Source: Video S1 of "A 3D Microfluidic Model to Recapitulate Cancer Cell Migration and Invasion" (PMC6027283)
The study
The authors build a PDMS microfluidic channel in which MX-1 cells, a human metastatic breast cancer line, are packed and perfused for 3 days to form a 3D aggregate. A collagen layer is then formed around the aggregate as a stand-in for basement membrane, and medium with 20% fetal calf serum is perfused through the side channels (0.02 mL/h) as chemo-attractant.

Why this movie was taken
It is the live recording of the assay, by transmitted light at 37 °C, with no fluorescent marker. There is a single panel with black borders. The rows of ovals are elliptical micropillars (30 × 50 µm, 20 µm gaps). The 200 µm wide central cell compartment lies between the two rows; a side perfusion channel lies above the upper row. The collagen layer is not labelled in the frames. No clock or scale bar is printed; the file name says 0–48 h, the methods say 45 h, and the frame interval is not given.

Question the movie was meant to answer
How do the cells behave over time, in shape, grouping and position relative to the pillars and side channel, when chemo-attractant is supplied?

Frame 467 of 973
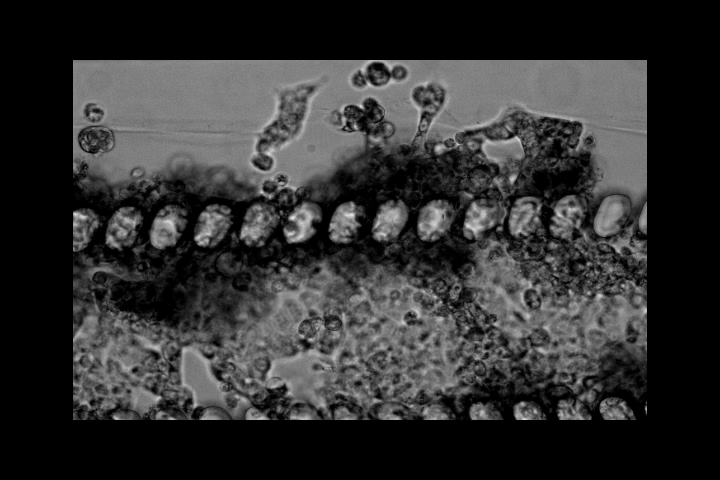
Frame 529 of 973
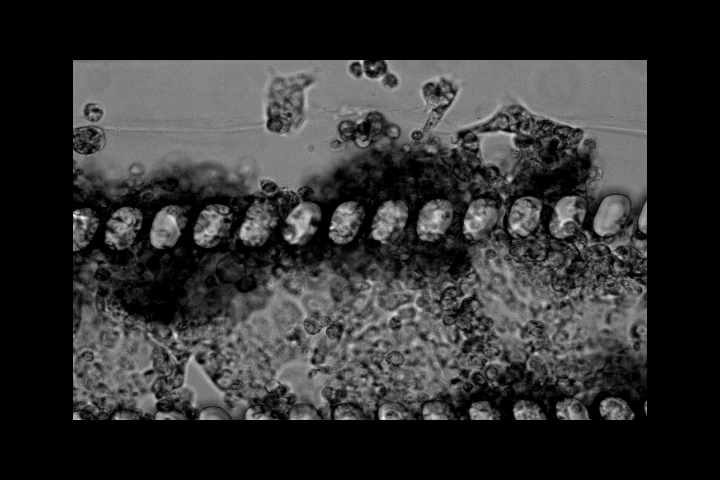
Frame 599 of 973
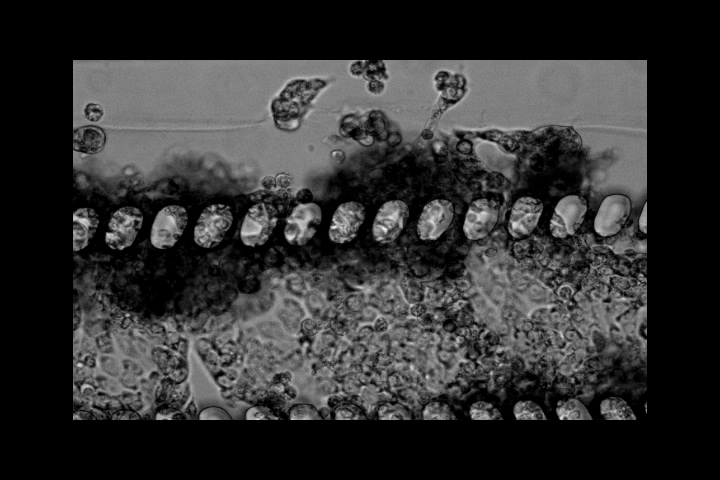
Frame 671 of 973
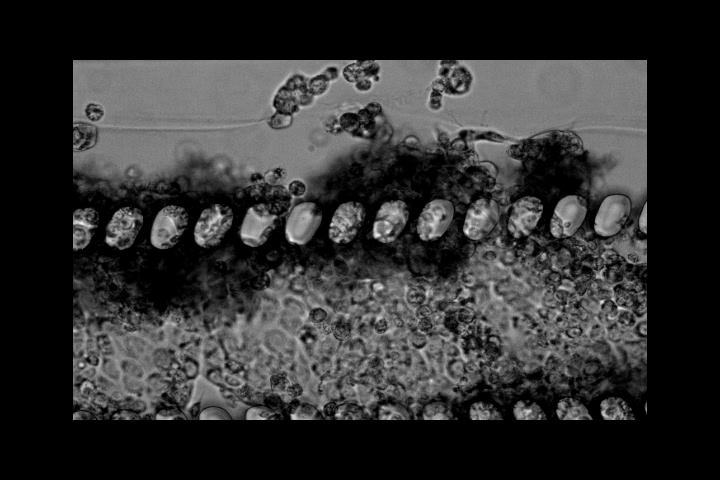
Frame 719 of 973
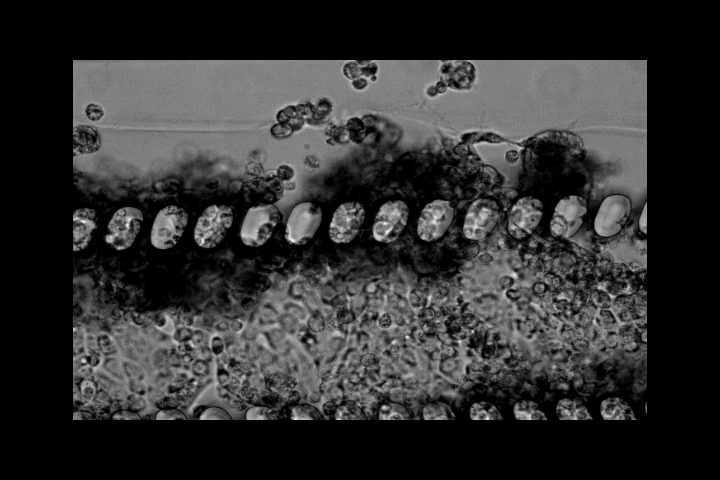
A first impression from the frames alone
Detached groups hold position far beyond the faint line and spring back together, as if held in an invisible elastic support. Seen: the three former leaders stay near the same place from about frame 444 to the end with no continuous visible tether, and the second group does so after about 666. The lone round cell in the channel barely moves for most of the recording. After the interruption the former leaders and second group are displaced, then return together within a few images close to their earlier positions. Known: unattached cells in a perfused channel should be carried off. Inference: the cells may sit in gel or on unseen fibres that deform and recoil, so the faint line need not be the outer edge of the collagen. Adhesion to floor or ceiling, or returning fluid or pressure, could also explain it. This matters because the line is the only available landmark for calling an exit.

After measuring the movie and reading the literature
Escaped cell clumps are held, not floating
Two clumps of breast cancer cells beyond the collagen line stay put in a perfused side channel, and in the single displaced image after a recording break one pair of cells clearly swings about 7-11 micrometres and comes back, so the cells are held by something the movie does not show.

The tests that would say what holds these cells - labelled collagen, beads, a recorded flow change - do not exist for this recording. What the pixels show is narrower than the first reader's account.

Are cells beyond the collagen line free? Apparently not. Both escaped groups keep station for hours: the lead pair with a spread of about 0.6 px over frames 669-885, the second group more loosely, with creep and rotation. A lone round cell was as still. Before about 685 the leaders were still moving. At the stated flow an unattached cell should leave the view in seconds (inference). One other pair shows what release may look like: held with hops for about 260 frames, gone between 259 and 261.

The shared 'spring back' is only partly there. Frame 887 is black and the stage moved by about 7 px across it. After registration, one displaced image remains, 889, which 891 duplicates. Of seven parts tracked in the two groups, only the lead right cell with its bleb clearly goes out and returns, by 6-10 px. The third lead cell and the top of group 2 do not go out; they, like most parts, end up further left. Four parts are ambiguous. Pillars, line, chain and far-left cells barely move meanwhile, and none of 92 earlier image triples shows an out-and-back of 4 px in either group. So the event is unusual and not a stage shift, but it is one event, and focus change may add to it.

Hidden gel is possible but a poor fit: motion was selective, and the authors label the line itself as the barrier; in another run labelled collagen forms narrow bands. Figure 2A shows what the movie crops off: a dark straight edge, probably the outer wall, within about 5-25 um of both groups at 40 h. Local anchoring to wall, floor, ceiling or strands is my best account (about 55%), untested. A flow-stopped pose would predict that all parts shift together, and they did not.

The paper shows the lingering (Fig. 2A, 2B) but, in what I read, not the break or the anchoring. The nearest known behaviour is recoil of bacterial streamers when flow stops. What is new is small: one cell pair, once, cause unknown. It is useful as a caution that crossing the line is not release.

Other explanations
1. Gel beyond the line (first reader's preferred inference), about 20%. For: long station-keeping; a lone round cell almost immobile; partial return. Against: selective motion, with the third lead cell not returning; the neighbouring pair lost at once; the authors label the line 'collagen barrier' and labelled collagen forms narrow bands in a different run. Faint gel is not excluded.
2. Stage shift or focus. Stage shift explains the 7 px offset across 887 but not the change 889->893 (pillars <=0.6 px): <=3%. Focus or parallax change of out-of-focus cells could add to apparent motion; lead left cell has a halo at 889: about 7%, not excluded.
3. Active migration or rearrangement, about 10%, and a good account of the third lead cell and group 2, which step left and stay. The lead pair would need roughly 40-50 um/h against a mean 13.5 um/h in the paper.
4. Flow-stopped pose at 889 with flow-loaded rest positions otherwise: a sub-case of the best explanation, about 20%. For: steps 889->893 are mostly leftward, as is the chemo-attractant arrow. Against: predicts that all parts shift right at 889, but the third lead cell and group-2 top did not.
5. Little or no real flow, about 8%. Against: Methods state perfusion; the pair vanished in one step.

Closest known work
Nearest in setting: PMC6027283 (source, opened): the same groups lingering past the barrier; no break, recoil or anchoring. Nearest in kind: PMC4997318 (opened, passages): bacterial streamers recoil elastically when flow is stopped and relax when it is lowered. Same: soft held mass in a microchannel, partial recovery. Differs: bacterial matrix, controlled flow, beads, measured elasticity.
PMC4928115 (opened, passages): load-bearing neutrophil tethers up to 30 um; differs: rolling leukocytes.
PMC10032539 (opened, passages): T. cruzi attached by extensible nanotubules under flow; differs: parasite.
PMC5644704 (opened, passages): breast cancer invasion chip; passages show no held or recoiling groups.
PMC2363138 (abstract only): colon cancer cells arrest on laminin in flow.
Left as new: only one lead pair of MX-1 cells going out and back once, cause unknown.

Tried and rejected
Stage drift for the return: rejected by pillar registration. Shared spring-back of both groups, which my first draft kept: narrowed after the object-by-object count. Return spread over several images: rejected, 893 is already back. Tethers by averaging and high-pass filter: none resolved, but the filter saturates near cells, so not a valid negative. Outer wall inside the movie frame: brightness is flat to the top edge, so it cannot be checked there. Zone medians of block matching are 0 px for 889->893 beyond the line because background blocks dominate. A 14 px step at frame 615 is a poor match. False template peaks: lead left, group-2 dark cell and a round cell at the right edge, which by eye only drifts. Shifts of 1-2 px in line and far-left clump could be creep or focus; not used. Pair silhouette tracker dropped frames; hops read by eye.

